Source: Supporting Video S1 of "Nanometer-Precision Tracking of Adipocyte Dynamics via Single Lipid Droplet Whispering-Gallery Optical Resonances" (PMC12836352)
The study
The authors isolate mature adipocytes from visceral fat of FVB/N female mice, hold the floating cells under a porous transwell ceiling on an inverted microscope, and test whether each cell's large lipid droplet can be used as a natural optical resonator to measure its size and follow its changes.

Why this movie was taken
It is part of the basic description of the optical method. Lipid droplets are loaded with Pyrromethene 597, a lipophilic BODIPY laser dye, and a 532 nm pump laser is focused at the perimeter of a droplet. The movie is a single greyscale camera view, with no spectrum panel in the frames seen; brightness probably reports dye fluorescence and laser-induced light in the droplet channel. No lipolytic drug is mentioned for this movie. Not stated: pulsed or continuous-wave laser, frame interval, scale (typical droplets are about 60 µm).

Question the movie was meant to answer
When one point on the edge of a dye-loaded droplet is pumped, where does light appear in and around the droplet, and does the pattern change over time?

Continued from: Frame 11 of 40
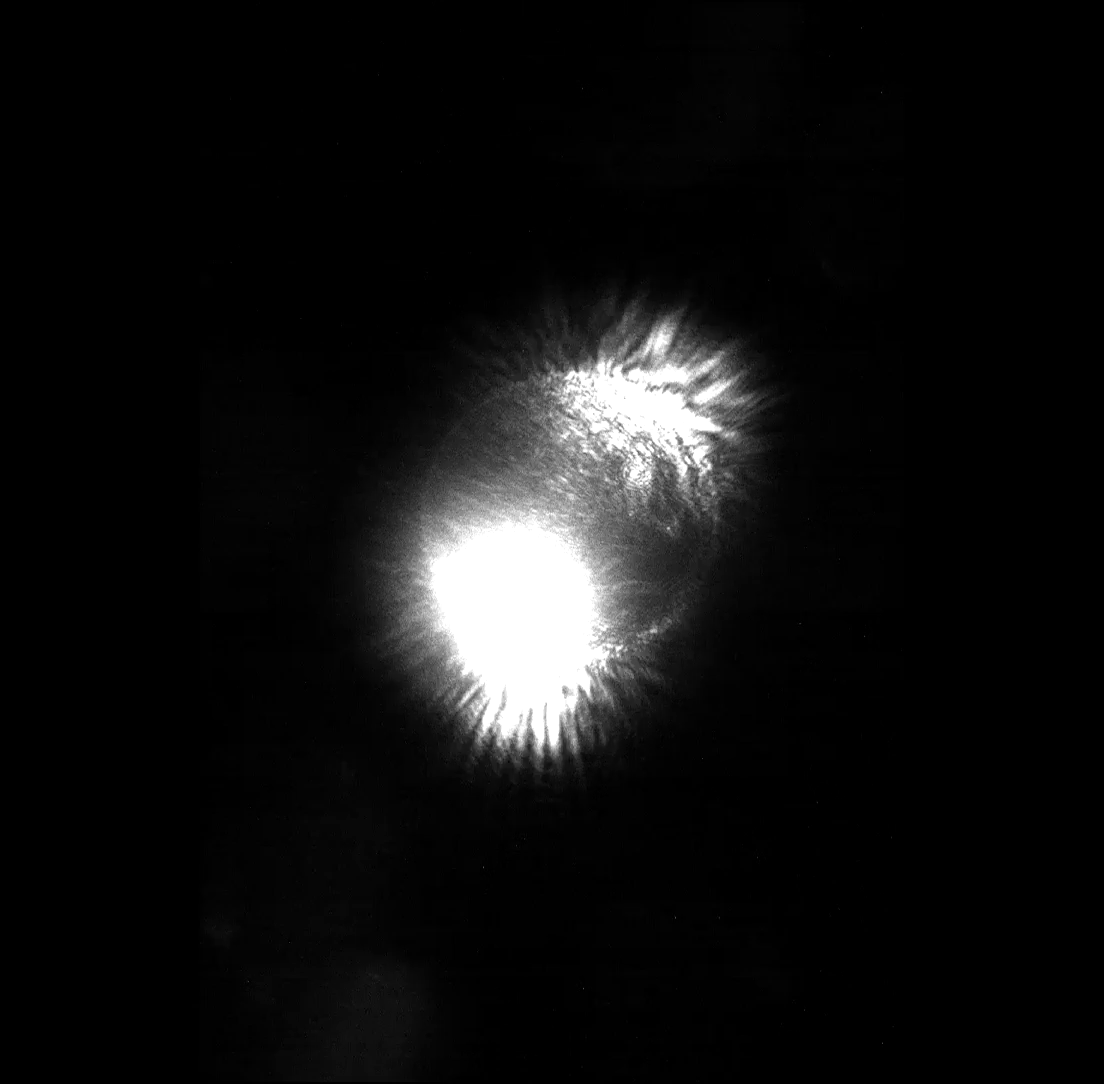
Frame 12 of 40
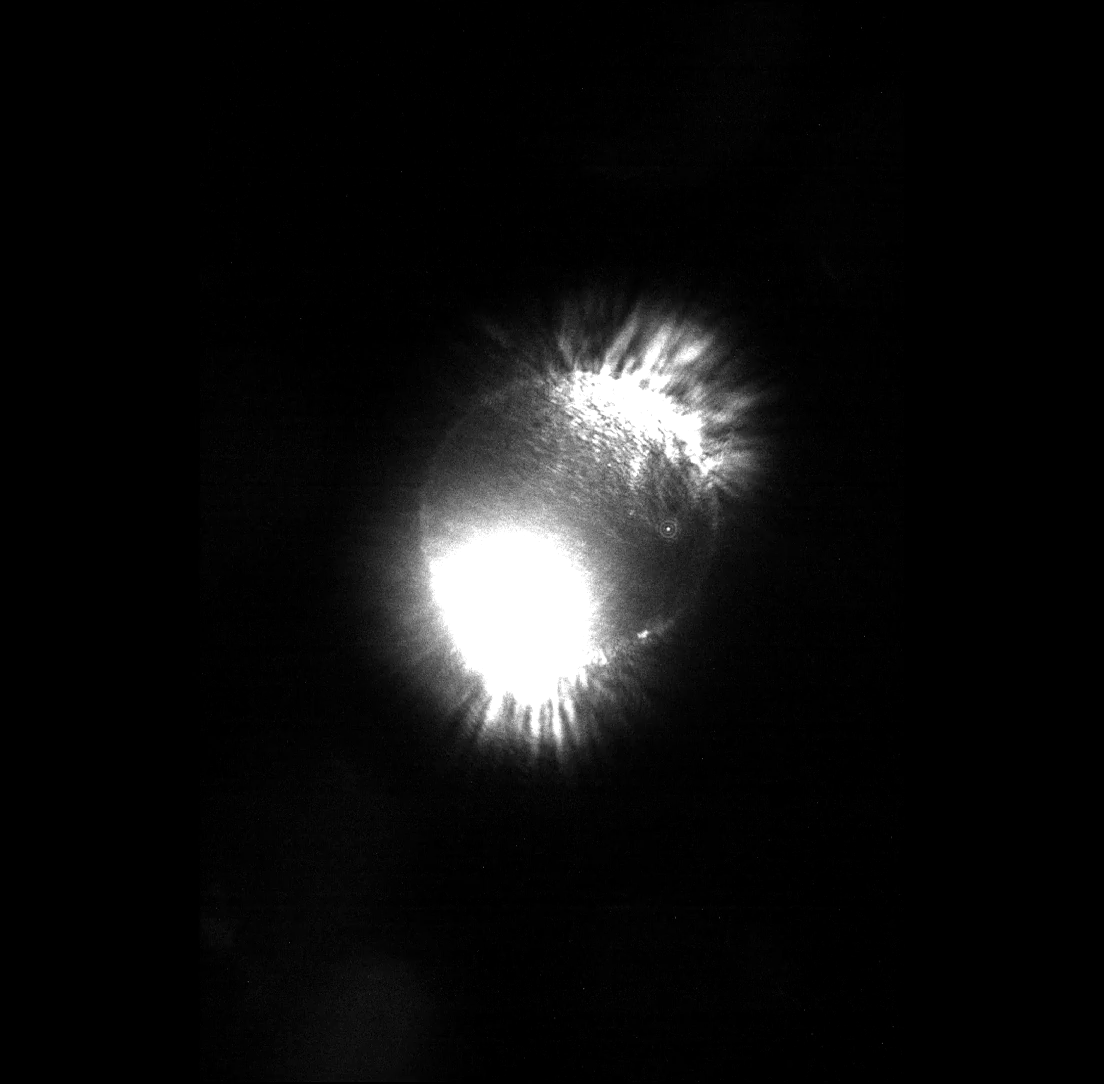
The adipocyte's fat store is still stable, with the droplet's size and roundness unchanged, while light crossing the lipid is steered through its surface differently. The far exit contracts slightly toward the rim and its outward streaks are redrawn, but both exits hold their places. In the cytoplasmic shell beside the pump, a broken stretch of scattering gives way to one compact bright spot, at a place that has scattered strongly before. The light probably strikes a single inclusion or organelle cluster there more strongly now.

Two ringed specks keep their places, yet one fades as the other flares. This fits particles sampling a shifting light field better than new structures appearing in the lipid, but does not show whether they lie on the cell or outside it.

The far grains keep their direction across the path of the light, so the pattern changes in detail while the main route stays the same. A thin arc of the lipid–cytoplasm interface is visible beyond the pump, but it is faint and could be ordinary scattered light, so it does not demonstrate circulating light.

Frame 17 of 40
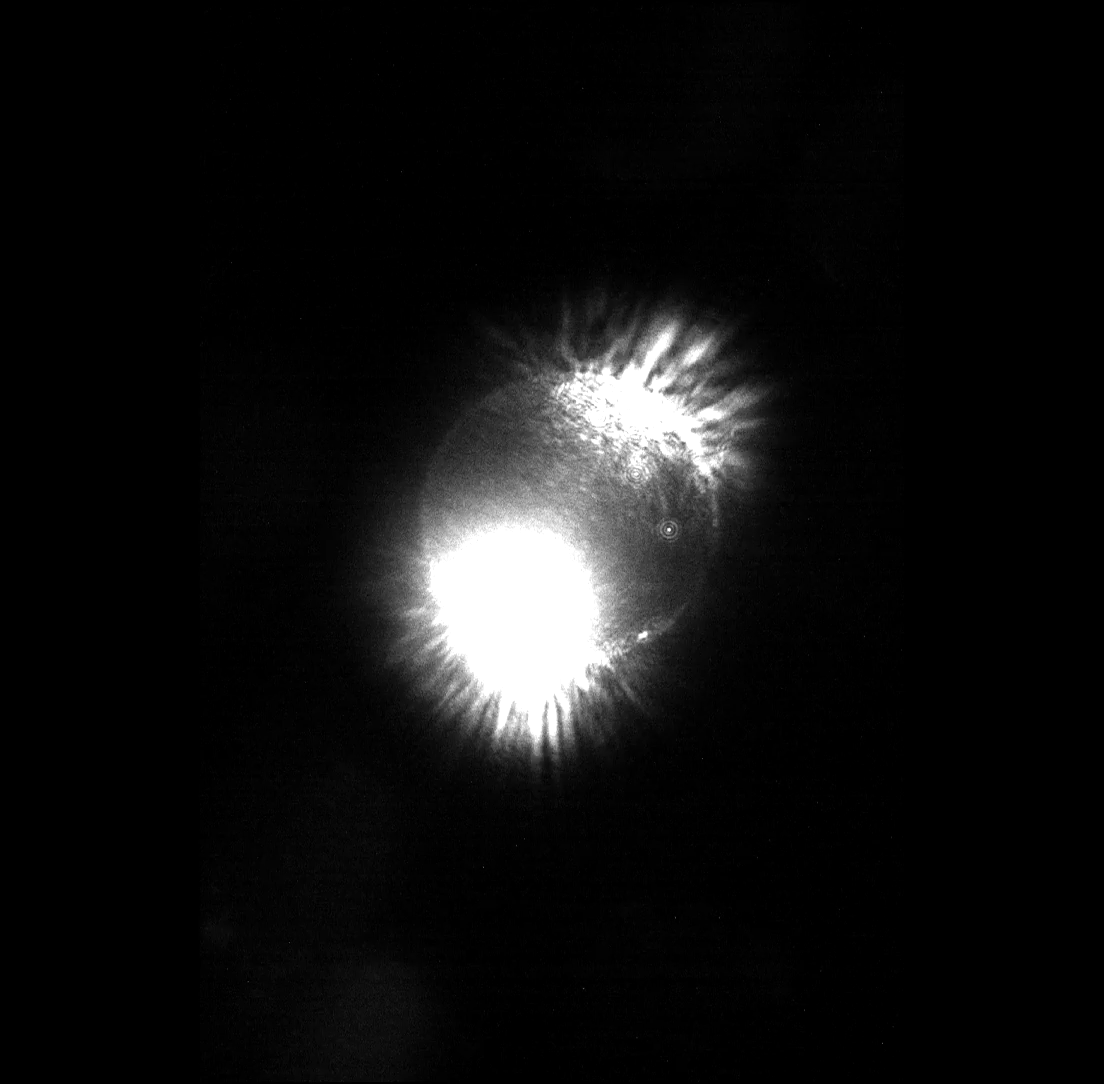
The adipocyte's triglyceride store again keeps its size and round outline, and both exits stay in place, so nothing here suggests fat loss. The most useful clue is in the cytoplasmic shell: the compact scatterer beside the pump almost disappears at frame 14, then brightens again at the same point on the rim. It is probably a persistent inclusion or organelle cluster, lit more or less strongly as the light field shifts, so its appearance at frame 12 was not a lasting change in the shell. Its return to the same spot also makes appreciable rolling of the cell unlikely.

Streaks now fan farther around the pumped edge, and the far grains are redrawn; their usual slant across the light's path is lost at frame 16 and partly regained by frame 17. Small changes in optical path or pump delivery could do this without remodelling the droplet. The concentric rings beside the far exit return at the place they held in the first frames. They probably come from a small particle or inclusion newly lit, not from circulating modes.

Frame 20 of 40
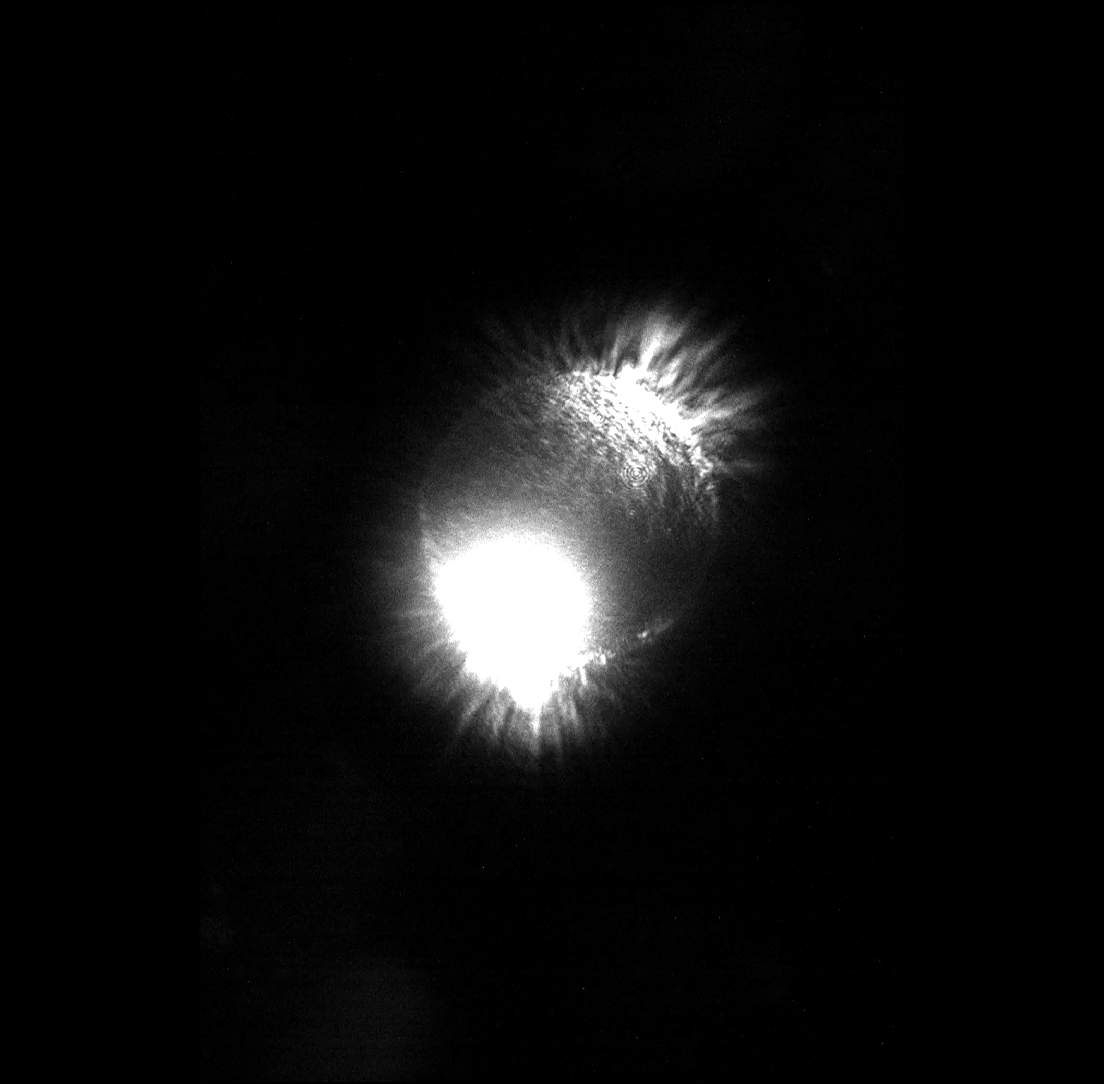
The adipocyte still holds its fat store stable, with the droplet's size and outline unchanged, while less light emerges from the pumped lipid and the far rim. The saturated area falls by about a fifth at the pump, to its smallest so far, and by about a third at the far rim. The glow of neighbouring material falls by about a sixth, so weaker excitation or poorer pump coupling is more likely than loss of this droplet's dye.

The scatterer in the cytoplasmic shell beside the pump fades and then returns, more weakly, at the same point. This second return strengthens the case for a persistent inclusion or organelle cluster under changing illumination, and for a cell that is hardly rolling. The rings beside the far exit also fade and return in place, as a particle or inclusion would when lit unevenly.

Within the lipid, the far grains keep their slant across the light's path while their detail changes, so the main route from pump to far rim persists under a flickering fine pattern. No complete bright rim appears, so circulating modes remain unproven.

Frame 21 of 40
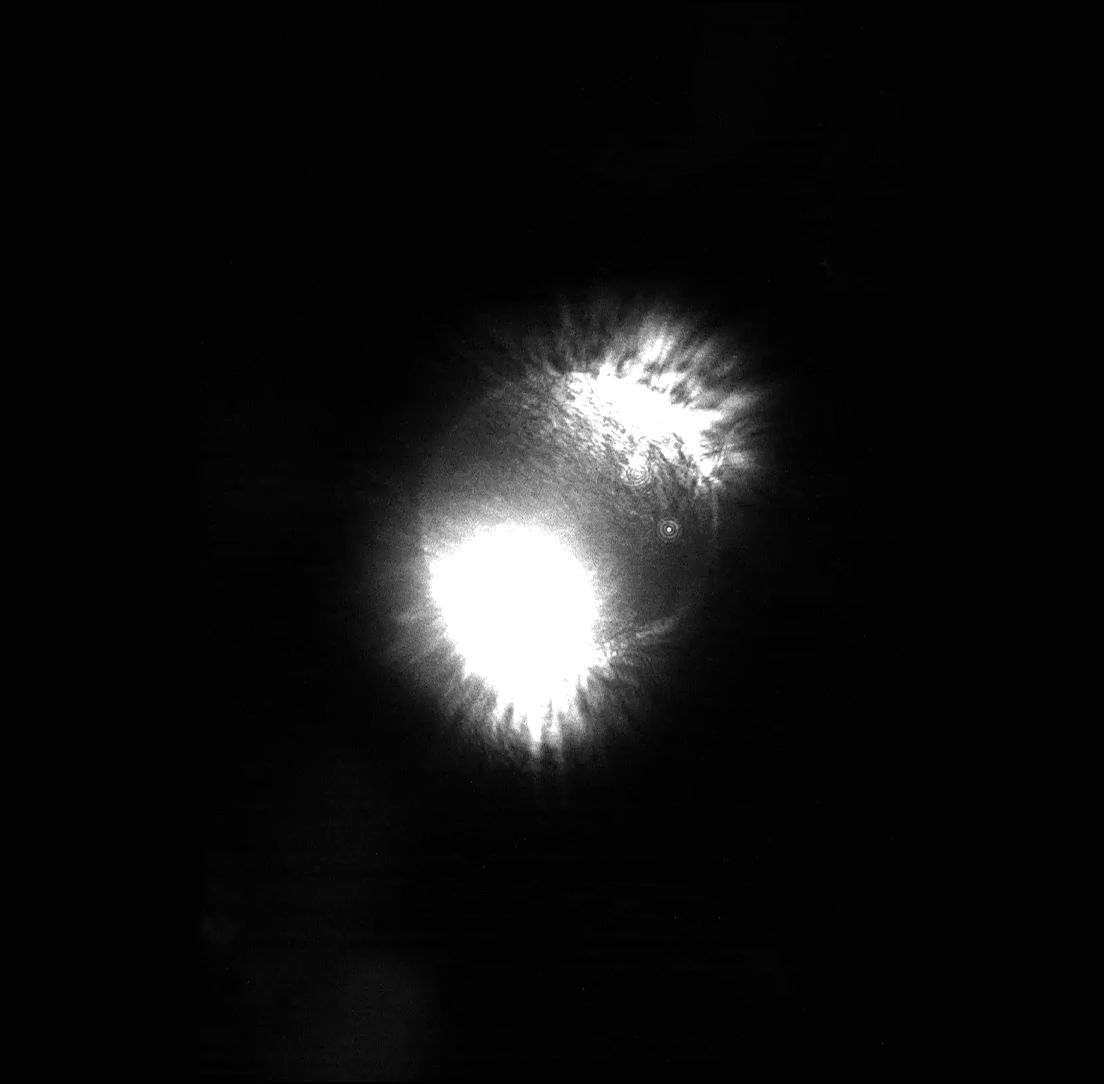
The adipocyte's triglyceride store stays the same size and shape, while the pumped lipid and far rim brighten together, reversing the dimming at frame 20. Recovery within one frame rules out lasting dye bleaching as its main cause. The glow from out-of-focus neighbouring material rises too, by about a quarter, so stronger excitation is more likely than a change in this droplet, although the camera could contribute.

Brightening alone does not explain the cytoplasmic shell beside the pump, where the compact scatterer gives way to a more diffuse band despite the extra light. The light field has probably shifted across the same persistent material, as in its earlier fading and returns. A ringed speck flares from near invisibility at its old place while its neighbour is partly lost in glare, so the speck was there all along and only its lighting changed.

A short arc of lipid–cytoplasm boundary just beyond the far exit is visible, as before, but stands out less from its surroundings than at frame 20. Light could be leaking along the interface there, but scattered light could outline it equally well, and the arc does not close into a ring.

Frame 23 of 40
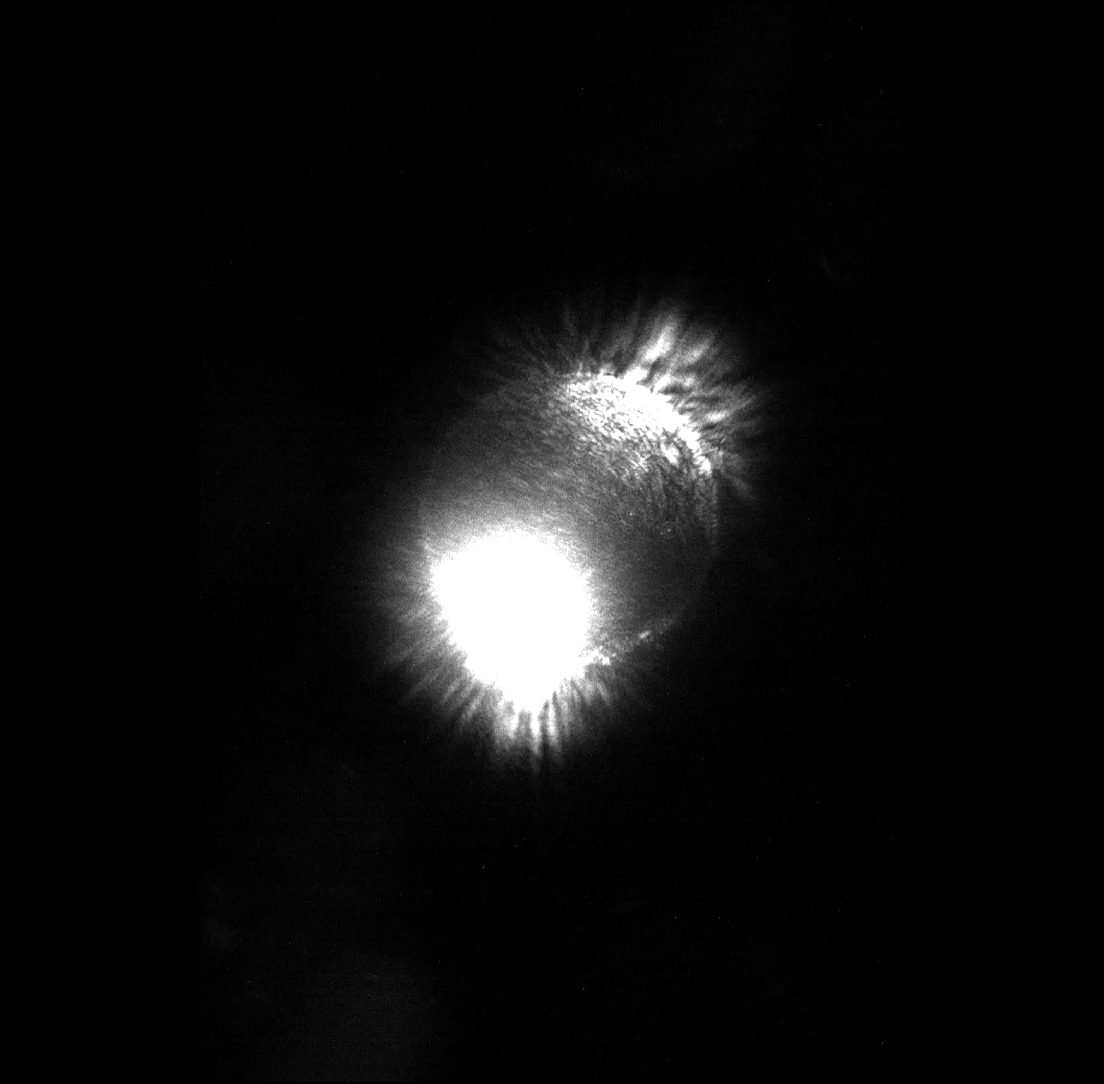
The adipocyte's triglyceride droplet keeps its size and outline while the light reaching its far side weakens. By frame 23 the far exit has shrunk toward the rim and the unsaturated light around it is down by about a quarter. The glow beside the pumped lipid falls only about a twentieth, and that of neighbouring material about a sixth. Weaker pumping probably contributes, but the larger loss at the far side suggests some light is also being redirected within the droplet or shell.

In the cytoplasmic shell beside the pump, the diffuse band resolves again into a compact scatterer at its earlier place, which then dims while a second spot closer to the pump stays put and stands out more. The shell therefore probably holds several persistent inclusions or organelle clusters, lit in varying proportions, rather than one scatterer.

Less glare exposes more of the far grains, still slanting across the light's path, and a thin, finely striped band hugging the interface just beyond them. Those stripes probably come from interference of light near the rim, but they fade out before closing a circuit, so resonance remains unproven.

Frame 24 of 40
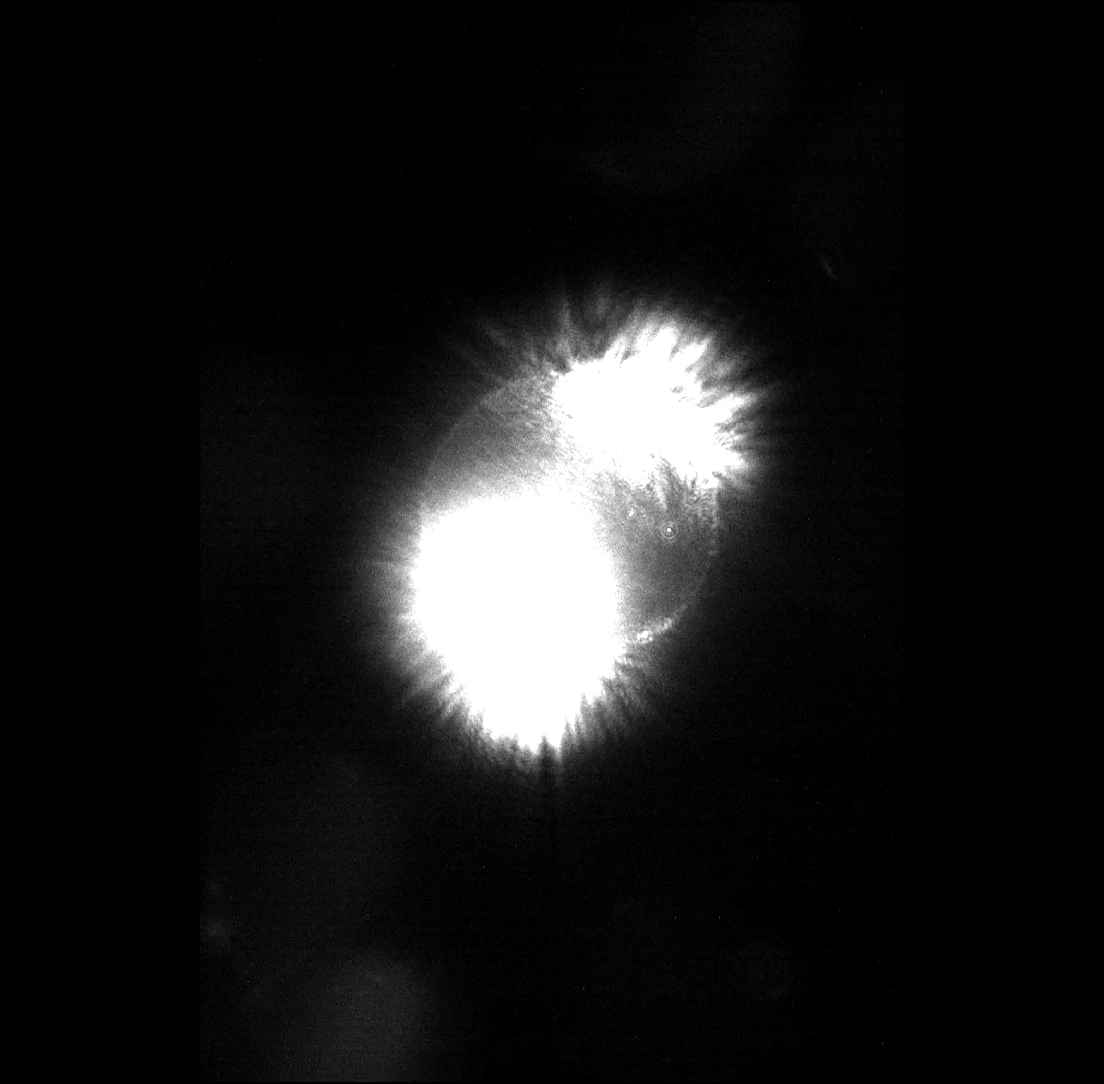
The adipocyte's triglyceride store keeps its size and round outline while the whole field again doubles in brightness, as it did at frame 3. The pumped lipid, the far rim, the haze through the core and the faint rounded material around the cell, probably out-of-focus neighbouring adipocytes, all brighten by close to the same factor of two. The streaks outside the exits also lose about a fifth of their contrast and look smoother, as if two successive patterns had been added. A frame exposed for about twice as long is therefore more likely than a surge of pump power. It is probably not an event in the cell, and it carries no information about bleaching or lasing.

In the cytoplasmic shell, the compact scatterer stays in place and extends into a short arc along the rim, while glare swallows its neighbour nearer the pump. The same inclusions or organelles are probably recorded over two slightly different light patterns.

Much of the lipid–cytoplasm boundary outside the glare is now traceable, and the striped band beyond the far exit persists. The outline stays faint and uneven, as general fluorescence or scatter could make it, so resonance remains unproven.

